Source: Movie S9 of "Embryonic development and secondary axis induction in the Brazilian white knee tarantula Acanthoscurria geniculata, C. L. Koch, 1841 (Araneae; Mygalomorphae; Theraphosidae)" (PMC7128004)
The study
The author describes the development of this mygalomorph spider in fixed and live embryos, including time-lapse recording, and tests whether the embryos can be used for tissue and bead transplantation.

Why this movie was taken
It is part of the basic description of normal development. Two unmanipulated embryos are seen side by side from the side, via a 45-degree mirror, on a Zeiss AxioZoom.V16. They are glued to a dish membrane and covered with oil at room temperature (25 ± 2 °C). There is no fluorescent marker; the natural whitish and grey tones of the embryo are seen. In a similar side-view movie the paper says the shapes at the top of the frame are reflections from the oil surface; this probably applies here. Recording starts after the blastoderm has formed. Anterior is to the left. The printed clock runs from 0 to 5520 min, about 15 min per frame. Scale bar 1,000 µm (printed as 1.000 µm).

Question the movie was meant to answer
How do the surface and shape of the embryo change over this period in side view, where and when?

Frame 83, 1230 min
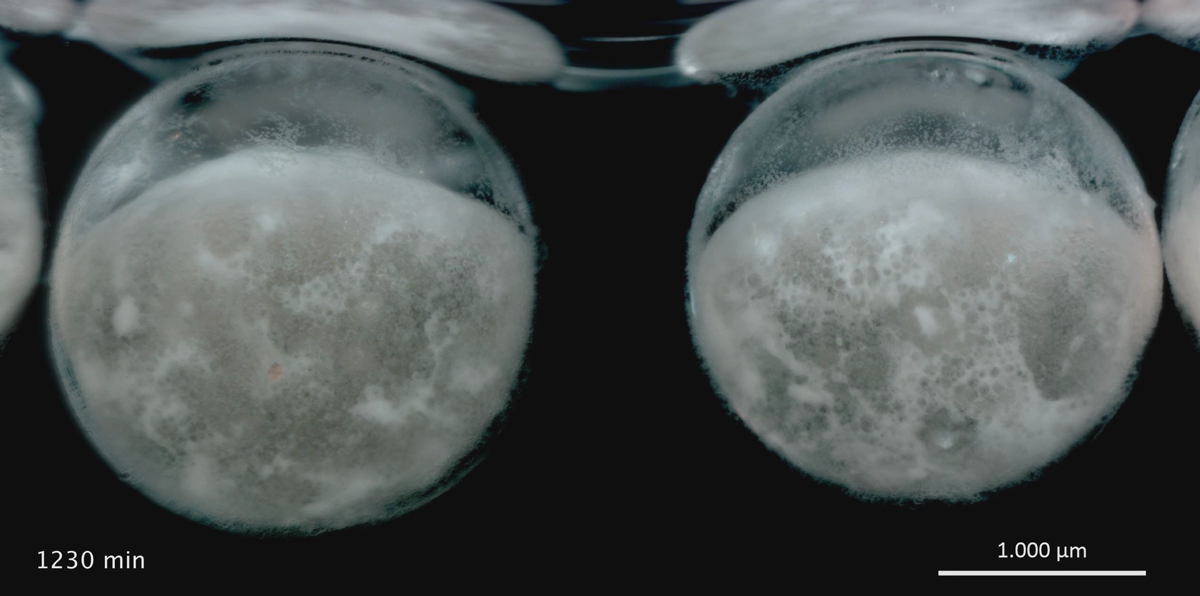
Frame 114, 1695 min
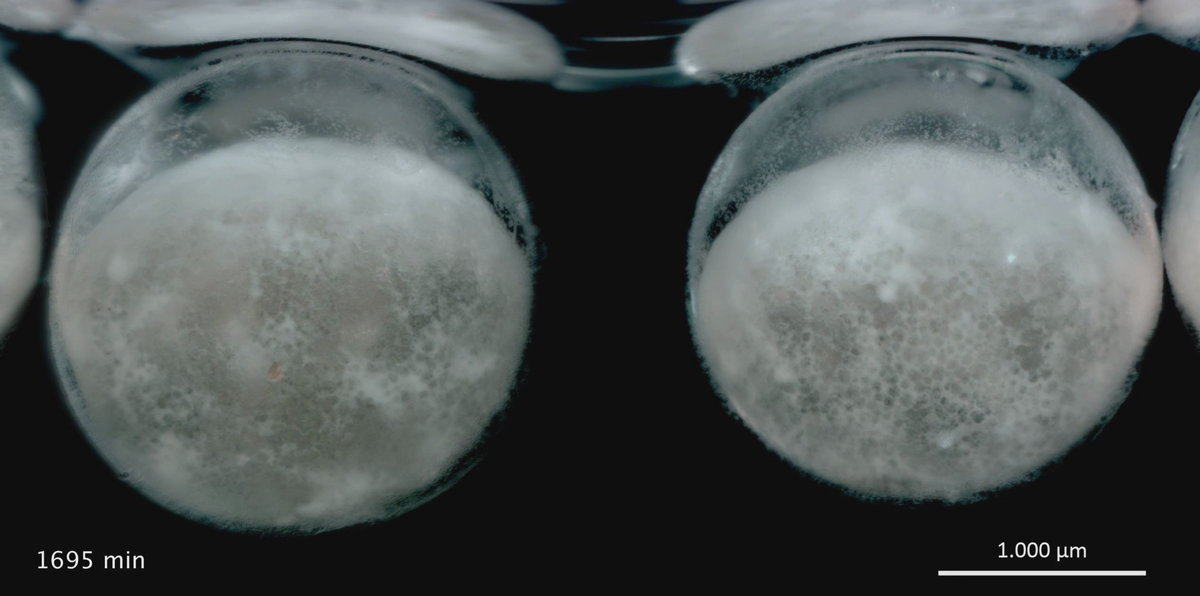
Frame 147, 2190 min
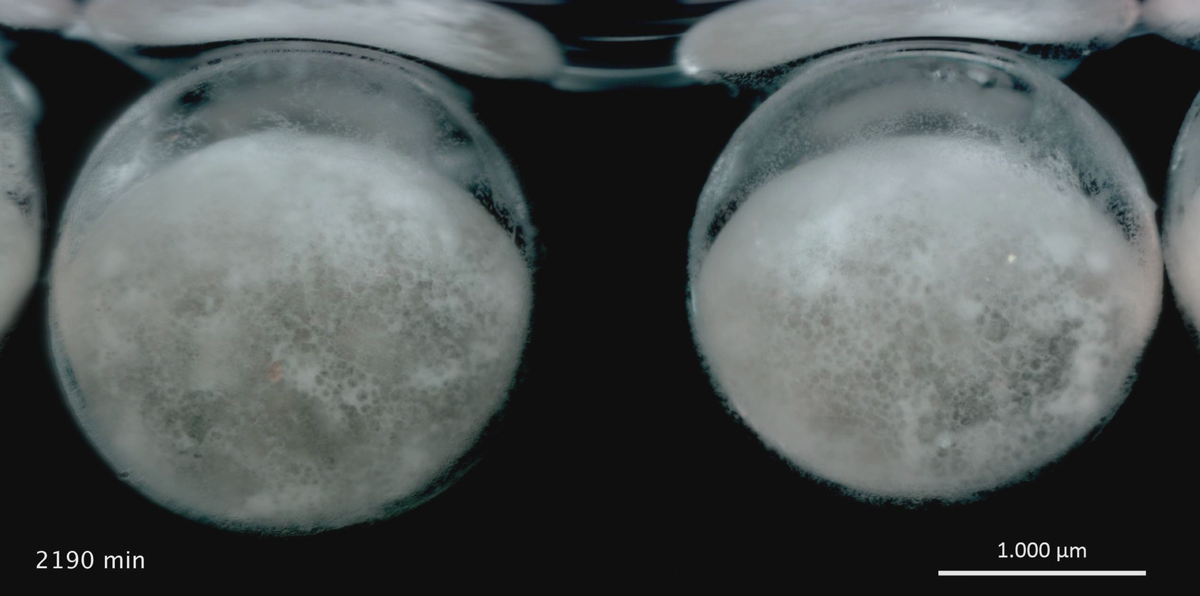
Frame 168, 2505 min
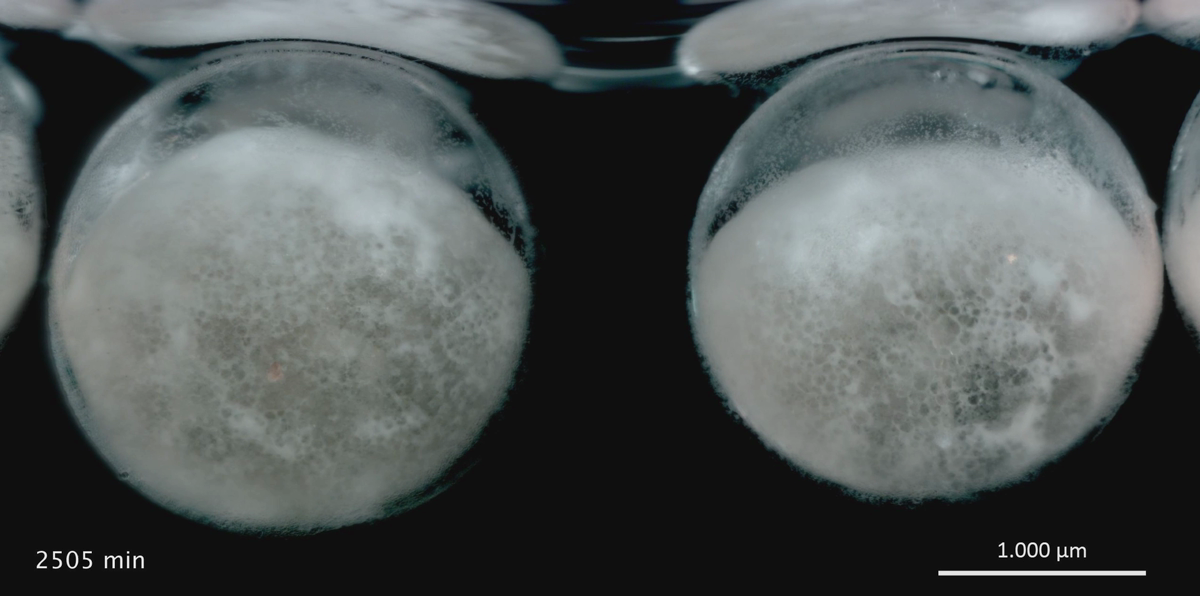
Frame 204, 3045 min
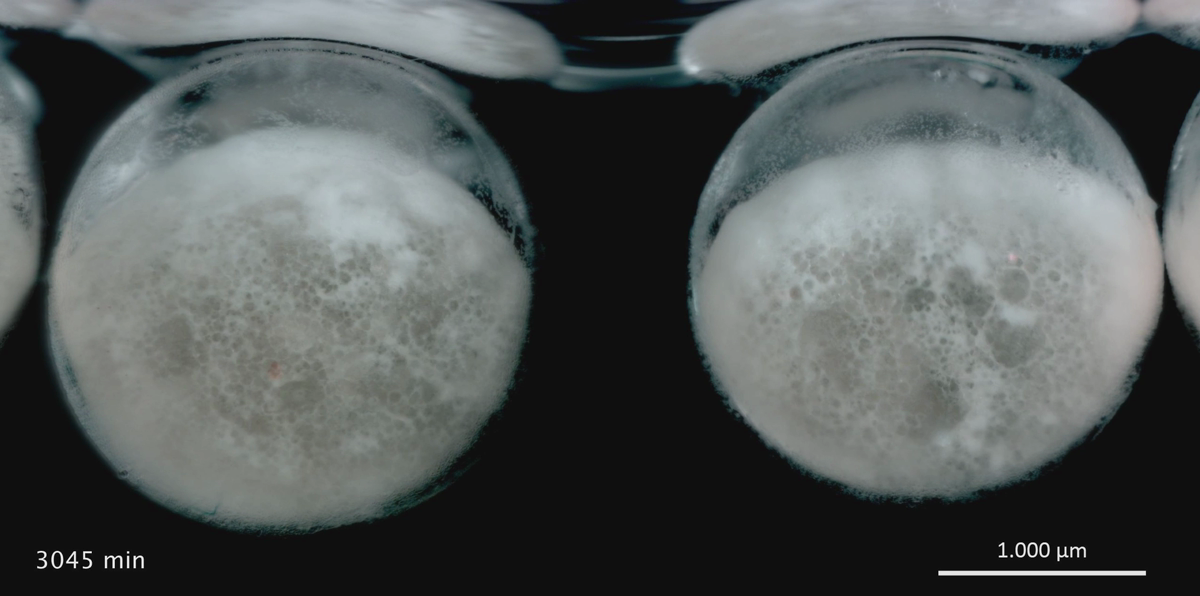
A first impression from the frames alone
Flank drift reverses to a long anterior stream after the probable cumulus reaches the posterior shoulder. Seen: flank patches first move toward the germ-disc face, then slide anteriorly by several hundred µm while the specks on the membrane stay fixed. In both embryos the stream follows the bulge's arrival. Known: in Parasteatoda, cumulus arrival precedes dorsal field opening and the disc-to-germ-band transition. Inference: disc or caudal tissue extending posteriorly could be balanced by an anterior counterflow of yolk, making the stream an indirect readout of an opening that is not resolved here. The embryo or yolk rotating as a whole inside the membrane fits the uniform motion equally well. Such a counterflow is not part of the background description.

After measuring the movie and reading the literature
Tarantula flanks flow headward as germ band forms
While the round tarantula germ disc becomes a long body, the flank streams about a millimetre toward the future head in two embryos, and in three others seen from above the middle slides the opposite way to both edges, so turning of the whole egg content as one body cannot be the only cause.

First, what could not be tested: nuclei and yolk are unlabelled, no embryo is seen from top and flank together, and no cumulus was removed. The one two-cumulus embryo (S12) did not show the zero net centre flow expected of a symmetric twin and is inconclusive.

A spider embryo starts as a round germ disc. A migrating cell cluster, the cumulus, reaches its rim, the disc opens there, and a long germ band forms. The first reader saw tarantula flanks slide anteriorly at that time, and proposed a counterflow while admitting that whole-embryo turning fits as well.

The slide is real in 2 of 2 embryos. With membrane texture removed, the right flank peaks at 58-87 µm/h around frames 121-151 and the left at 39-71 µm/h around 139-169, summing to about 1.2 and 0.9 mm, while membrane specks stay within 1 px horizontally. The flow turns from upward to anterior rather than reversing, and in the right embryo slow anterior drift begins about 5 h before the cumulus is stated to vanish.

Top views separate the explanations. In 3 of 3 normal embryos, one in S7 and two of a second species in S8, the middle moves toward the cumulus side and the edges move back. Only S7 has a measured edge profile: +9.7 px/h at the midline against -9.0 and -4.2 at the two edges; in S8 the edges are read from flow maps. A rigid body cannot do this. But the clean two-sided reversal lasts one window; later it is one-sided, then near zero, and the embryo also turns slowly in plane. So rotation contributes but is unlikely to be the main cause. In S1, 1 of 2 embryos streams away from its cumulus side; the other was younger, so it is a weak control.

The flank stream comes at a similar time after cumulus loss in S1, S7 and S9, but the S7 midline peaks later than its edges reverse. That does not favour a strictly passive balance; active dorsal-field spreading remains open. Linking the S9 flank to the S7 and S8 edges is inference across embryos.

The source paper describes disc opening, dorsal field and convergent extension, and Fig. 10a draws rim arrows at stage 6. I found no flank stream in what I read; Figs 1 and 4-9 and ESM14 were not viewed. The nearest later review says it is not known whether dorsal-field cells spread over, mix with or push back the contra-orbital cells. What is left as new is direction, speed and opposition to the midline, in two species and few embryos: a measurable case of a known rearrangement.

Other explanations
- Whole embryo turning as a rigid body inside the membrane: fits S9 alone, where one flank moves almost uniformly, and fits the small S7 turn and the one-sided S7 edge at 257-267. Against: a rigid sphere cannot have both edges going against the midline, as seen in S7 245-255 and in both S8 maps; also in S7 257-283 the axial speed at +/-0.78 R averages about 2-3 px/h where a rigid roll would predict roughly half the midline value (inference), although leftover static texture could lower edge speeds. About 12% as the main cause of the S9 stream, because S9 itself has no top view; higher as a contributor.
- Active spreading of dorsal-field cells that push the flank, rather than passive return flow: not excluded; edges reversing before the midline peak and the drift before cumulus loss favour an active or earlier component. This is a rival for cause, not for the motion.
- Deep yolk moving under a still surface: not separable in reflected light; about 10%.
- Stage, mirror, focus or membrane drift: specks fixed, the two embryos peak hours apart; about 1%.

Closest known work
- PMC7128004 (source, opened, read in part): same movies; disc opening, dorsal field, convergent-extension arrows, caudal shift. Left as new: the measured anterior flank stream and its opposition to the midline.
- PMC9574639 (opened, passages): nearest later statement. The dorsal field greatly expands after stage 6, and it is 'currently not known if the dorsal field cells spread over, intermingle or push back and replace the contra-orbital cells'. Left as new: a tissue-scale direction and speed, without cell identity.
- PMC5574703 (opened, passages): Parasteatoda; cumulus arrival opens the disc, convergent extension elongates clones; embryos without a dorsal field stay radial. No flank flow in those passages.
- PMC4982120 (opened, passages): Parasteatoda germ-disc formation; yolk globules lie inside blastoderm cells. Background.
- PMC4618530, PMC13060839: title and abstract opening only. Kanayama et al. 2011 is the obvious prior work on convergent extension and was not opened; it could contain this flow.

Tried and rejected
- Flow without static-texture subtraction and with short search range: biased or saturated.
- Translation plus in-plane rotation fit to S7: hides the edge reversal; kept only for the turn.
- S12 as a two-cumulus test: net centre flow was not zero; wounded embryo, n=1, no conclusion.
- S1 right embryo as a negative control: its cumulus was still visible to about frame 741, so lack of a stream (-5 to +4 px/2 h while the left streamed; up to +9 in the last window) may be stage, not direction. Only evidence that the dish did not drift.
- The S7 axis (38 deg) was set by eye from cumulus position.
- Checks failed or returned nothing.

